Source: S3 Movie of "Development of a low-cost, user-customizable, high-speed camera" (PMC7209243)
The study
The authors build an inexpensive standalone high-speed camera with a monochrome image sensor, mount it on microscopes, and test it on several applications, including the behaviour of adult Caenorhabditis elegans.

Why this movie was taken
It is one of several examples of worm behaviour; the caption calls it mating behaviour. It is a single greyscale view with no fluorescent marker described. The strain for this movie is not stated (the study used wild-type N2 and two GFP reporter strains), nor is the microscope (a Zeiss Nomarski microscope and a Leica stereomicroscope were used). No label identifies sex or body parts, so the caption is the only evidence for mating. Recorded at 211 fps with 8x analog gain, slowed to 30 fps. The file has 628 frames but only about 314 distinct ones, so many are repeats; if the distinct frames are consecutive, they are about 4.7 ms apart and span about 1.5 s. No clock or scale bar; adults are about 1 mm long.

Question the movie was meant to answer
What movements of the body and internal structures can be seen at this frame rate during the behaviour filmed?

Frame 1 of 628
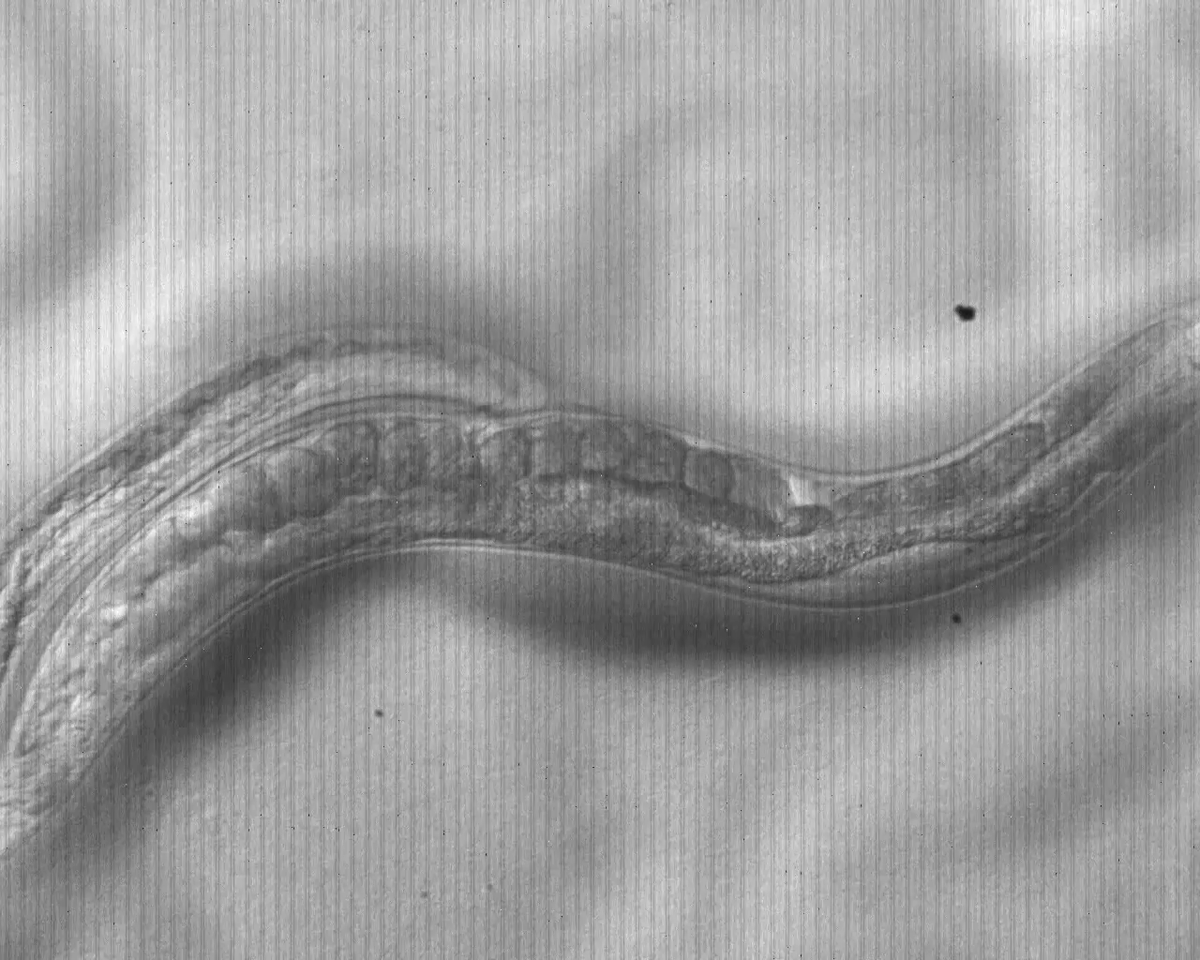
Two adult *C. elegans* appear to be in contact. Each is a fluid-pressurised tube enclosed by elastic cuticle, and body-wall muscles along its dorsal and ventral sides contract in alternation to bend it. In mating, known from other work, a male presses the ventral side of his tail against a hermaphrodite, backs along her until the hook and post-cloacal sensilla find the vulva, then inserts his spicules and transfers sperm (PMC3618225). At a few milliseconds per frame, the recording can test how fast the bodies bend and slide, and whether gonad and gut move independently or are simply carried along.

The larger animal holds a shallow S-bend, so opposite muscle sides are probably shortened in neighbouring regions. A single file of large, boxy cells lies beside the granular intestine, which suggests a hermaphrodite. Partway along the file, pale strands converge on a shallow dip in her body edge, and cells continue on both sides of it. That arrangement suits a vulva opening from the uterus, so these cells are probably eggs or unfertilised oocytes in the uterus. The pale cleft farther along marks the end of the file and is a weaker candidate. A second body lies along the outside of her bend, and its tapered end reaches just past the dip. It is probably the male, as the caption implies, but no rays, fan or spicules are resolved, so neither his sex nor which end this is can be established. One frame cannot show whether either worm is moving.

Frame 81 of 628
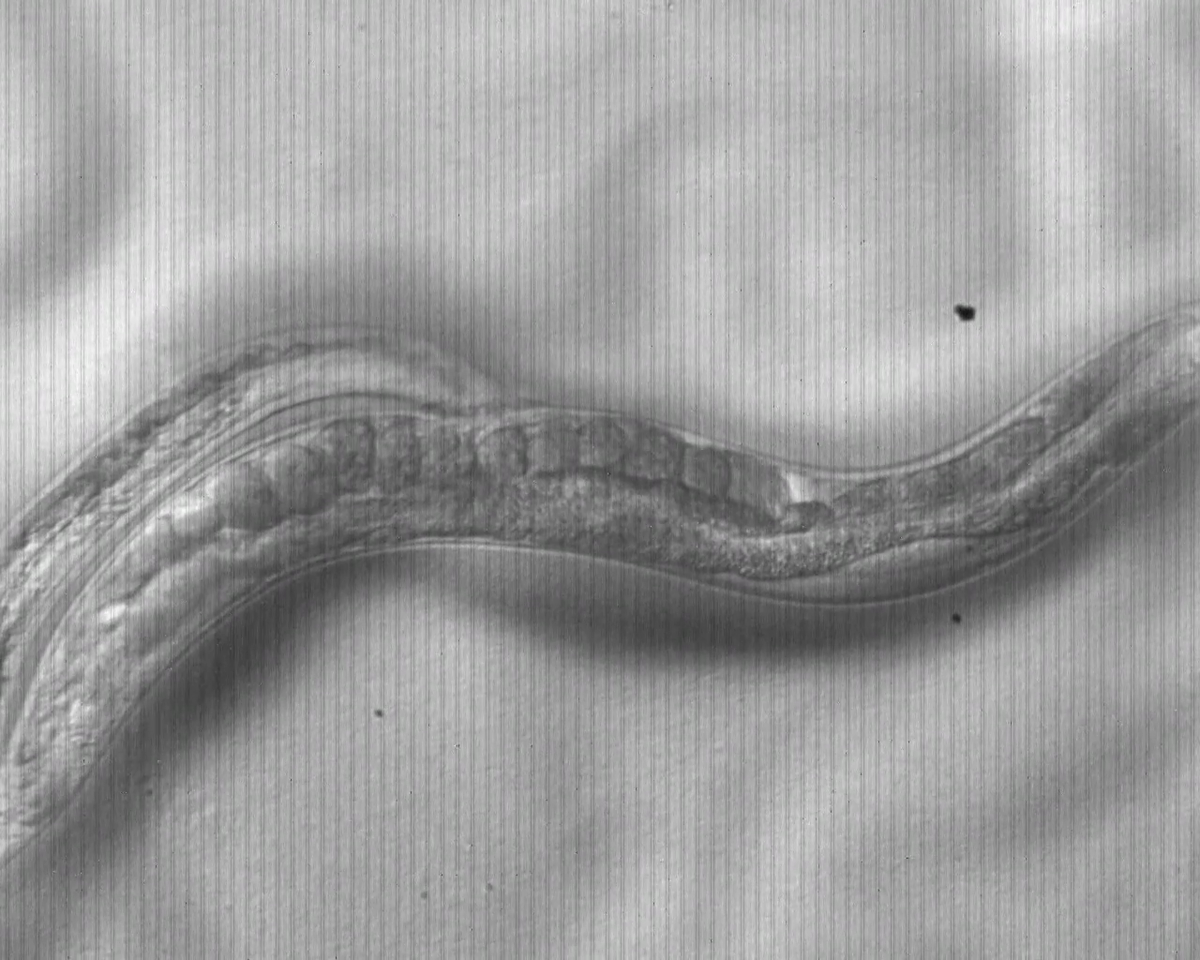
The partner slides back along the larger worm while she holds her posture. Over about 0.2 s, if the distinct frames are consecutive, the partner's tapered end withdraws toward the dip in her body edge by roughly a third of her body width, close to 0.15 mm/s for animals of normal size. Her dip, cleft and boxy cells shift by only a percent or two, so the displacement belongs to the partner.

Tissue all along the partner's visible arch travels the same distance while the arch keeps its shape. That is a lengthwise slide of the whole visible body, probably driven by body-wall muscles passing a bend along it; a local bend or a tip tilting out of focus would not carry distant tissue equally far. What it means depends on which end is visible. Known mating males scan backward, so a retreating head would fit backing, whereas a retreating tail would mean a forward adjustment that brings the tip back to the dip after passing it. Neither vulval contact nor spicule insertion can be seen.

Her cells keep their order and spacing. No egg release or independent gonad contraction is evident.

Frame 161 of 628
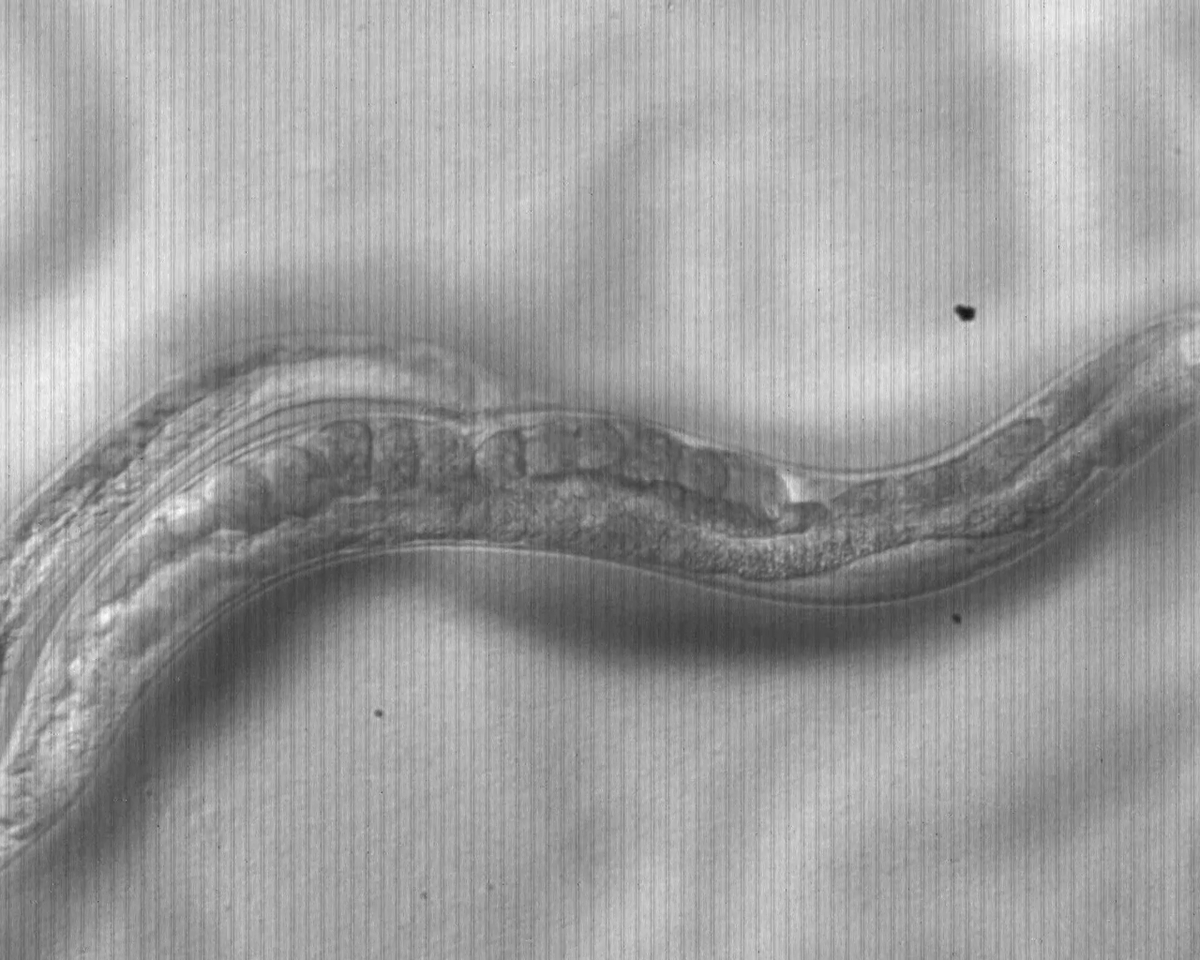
The partner's retreat ends and he reverses direction. Over about 0.2 s, assuming consecutive frames, he slides back a few percent of her body width more, slows to a stop about a third of the way through, then moves tip-first again and regains roughly a tenth of her body width by the end. Tissue along his whole visible arch takes part, so his body-wall muscles have probably reversed the direction of travel rather than just relaxing or bending. The larger worm barely moves, so he is not being pulled by her.

At the contact, pale strands converge on the dip in her body edge between two boxy cells. His tip draws back almost to the dip before turning round. If the tip is his tail and the dip her vulva, this would suit a male moving back and forth to locate it, but that remains a guess and no spicules are resolved. The dip and the strands stay with the same two cells through this turn, which favours her own anatomy over a dent pressed by him. In other work, X-shaped vulval muscles attach at the vulva (PMC7341117). Her cells keep their order, again without visible gonad contraction.

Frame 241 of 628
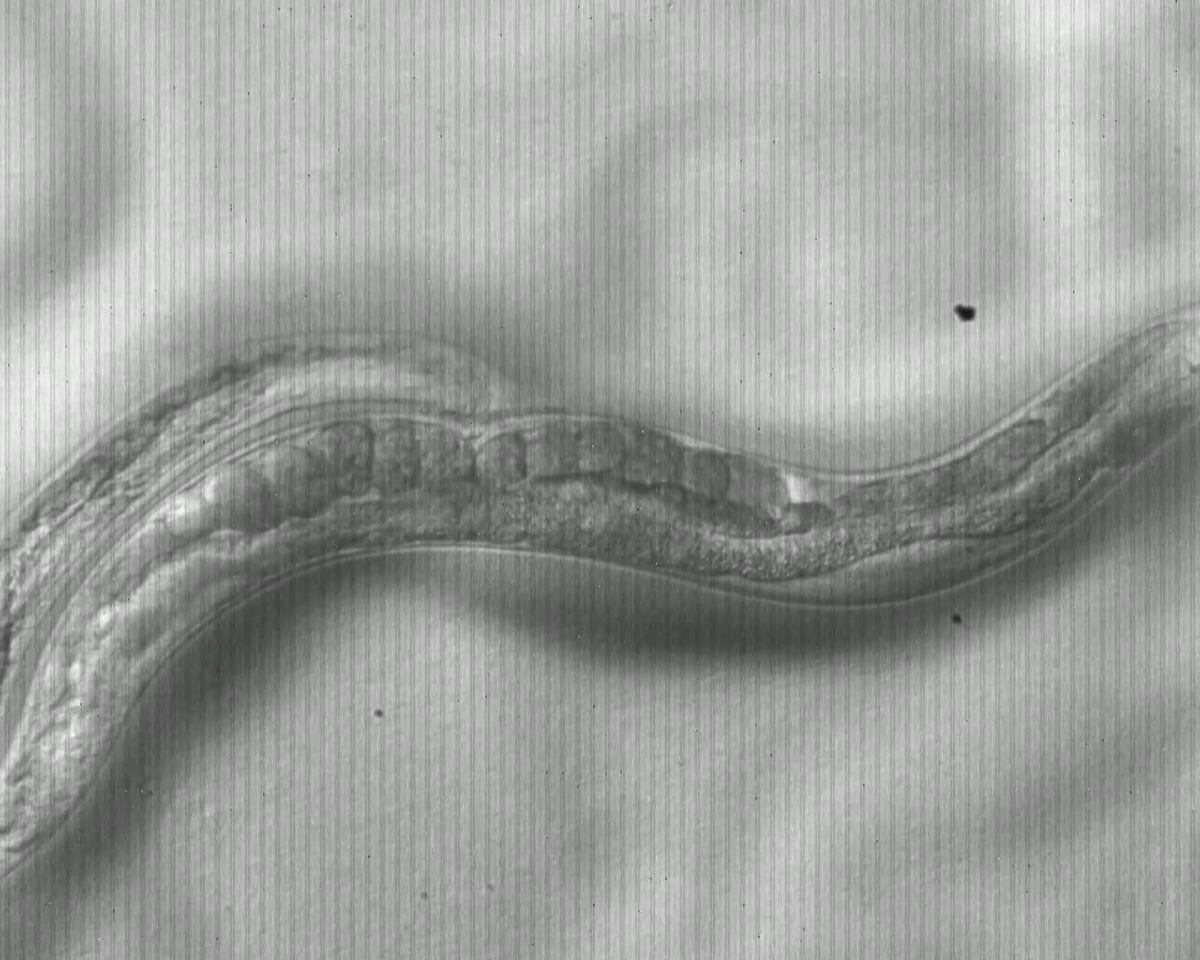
The larger worm keeps holding her posture while the partner makes a small further advance and then pauses. Over about 0.2 s, if the distinct frames are consecutive, tissue along his arch slides tip-first by about a twentieth of her body width, mostly in the first half, and then nearly stops. His end stays beside the dip in her body edge, a little past it. Because the movement runs lengthwise along his visible body, weak body-wall muscle drive explains it better than a roll would.

Her dip and the pale strands beneath it stay between the same two cells as the partner shifts, which favours her own anatomy, probably the vulva, over a dent made by pressure. The boxy cells flanking it would then lie in the uterus, as embryos or unfertilised oocytes. They keep their shapes and order, with no sign of egg laying. A pause with the tip near the dip would suit a male testing for the vulva, if this is his tail, but spicule insertion and sperm transfer remain unseen.

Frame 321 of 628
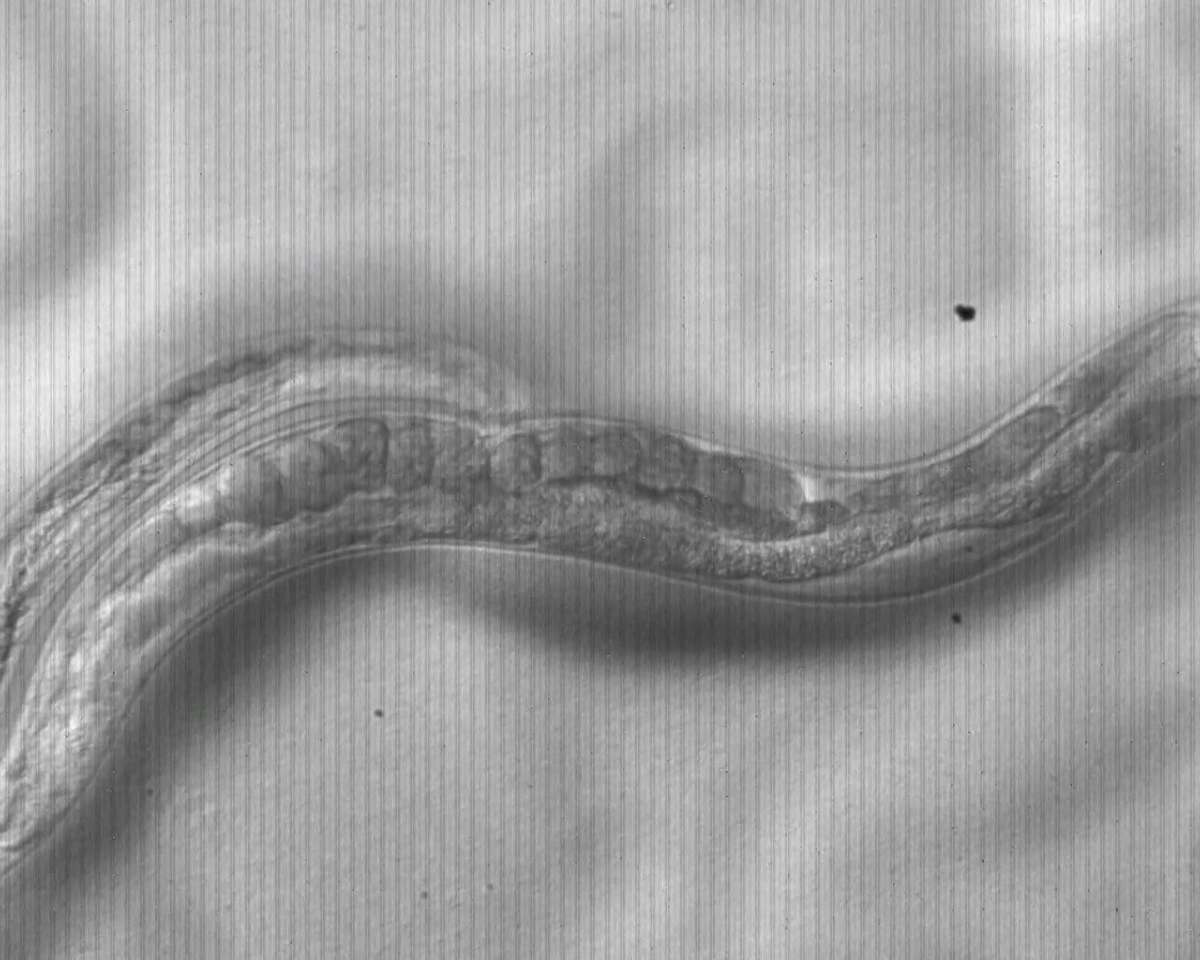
The larger worm begins to creep along her own track, and the partner moves the same way. Over about 0.2 s, if the distinct frames are consecutive, the pale cleft, the boxy cells and the dip in her edge all advance by roughly a tenth of her body width, toward the cleft side. The movement is most evident late in the interval. Her S-bend stays nearly fixed in space while tissue passes through it, as expected if body-wall muscles propagate bends along the body during crawling. Whether she moves forward or backward is unclear because neither of her ends is identified.

The partner advances slightly farther, by a seventh of her body width at most, so his tip stays just past the dip. Hermaphrodites in other work keep crawling during mating and males must keep up (PMC2715377). He could be actively keeping pace; pure drag is less likely because he does not fall behind her. The dip remains between the same two cells although he has slid both ways over it since the first frame, so it is very probably part of her. The cells keep their order, so they are largely carried along. No spicules are resolved.

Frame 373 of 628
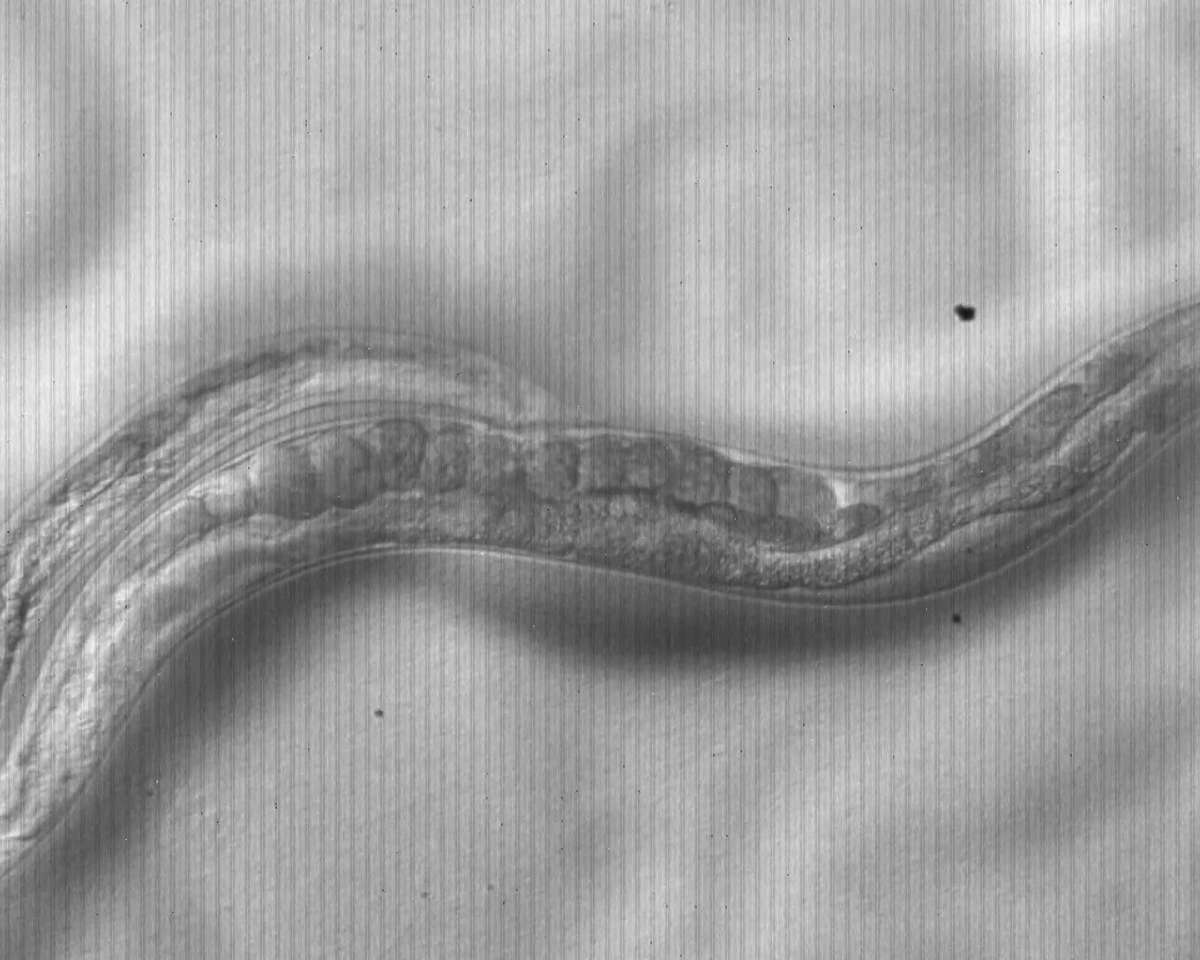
The larger worm's creep has become a steady crawl, and the partner falls behind her. In about 0.12 s, if the distinct frames are consecutive, her cleft, boxy cells and the oval structure beyond them all advance by roughly a quarter of her body width. That is more than in the previous, longer interval. For an adult of normal size it comes to very roughly 0.15 mm/s, an ordinary crawling speed. Her outline keeps almost the same curve while tissue slides through it, so body-wall muscle is probably passing the bend along her body.

Tissue along the partner's arch advances only about a tenth of her body width, less than half as far. Her flank is therefore slipping past him, and her dip moves closer to his tip. A firm grip or a spicule lock would carry him along at her speed, so neither seems to hold him here; his own slower crawl or partial drag remains possible. The dip still lies between the same two cells after this longer travel, which supports the vulva reading. The cells keep their order and move with her body wall, without visible gonad contraction or egg release. No spicules are resolved.

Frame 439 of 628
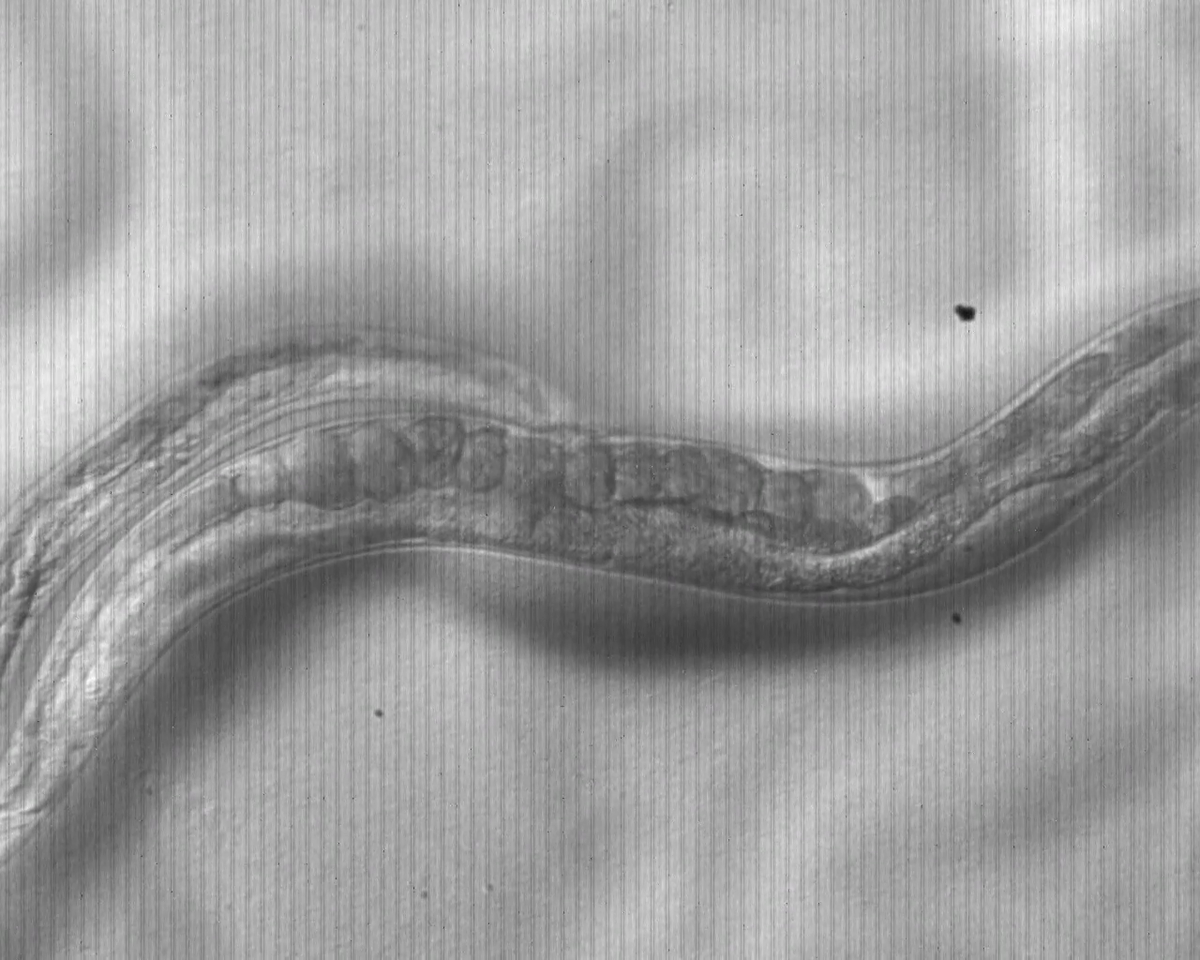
The larger worm keeps crawling at slightly below her previous pace, and the partner keeps falling behind. Over about 0.16 s, if the distinct frames are consecutive, her cleft, boxy cells and oval structure advance fairly steadily by another quarter of a body width, a little over 0.1 mm/s. Her S-bend stays almost in place, so her body-wall muscles are probably still passing the bend from segment to segment.

Tissue along the partner's arch advances about a seventh of her body width, roughly half as far as she goes, through a nearly fixed curve. His tip, which lay just past her dip, now lies almost over it because she has moved under him. He travels tip first: if the tip is his tail, he is backing too slowly to hold his place against her crawl. Slipping like this argues against a grip, but drag could contribute to his slow advance.

Her cells keep their order and nearly their spacing, but those passing over the crest of her arch look rounder than when boxy on its flank. A slight roll, a change of focus or pressure from the bend could do this, so it is not evidence of gonad contraction. No spicules, sperm transfer or egg release is visible.

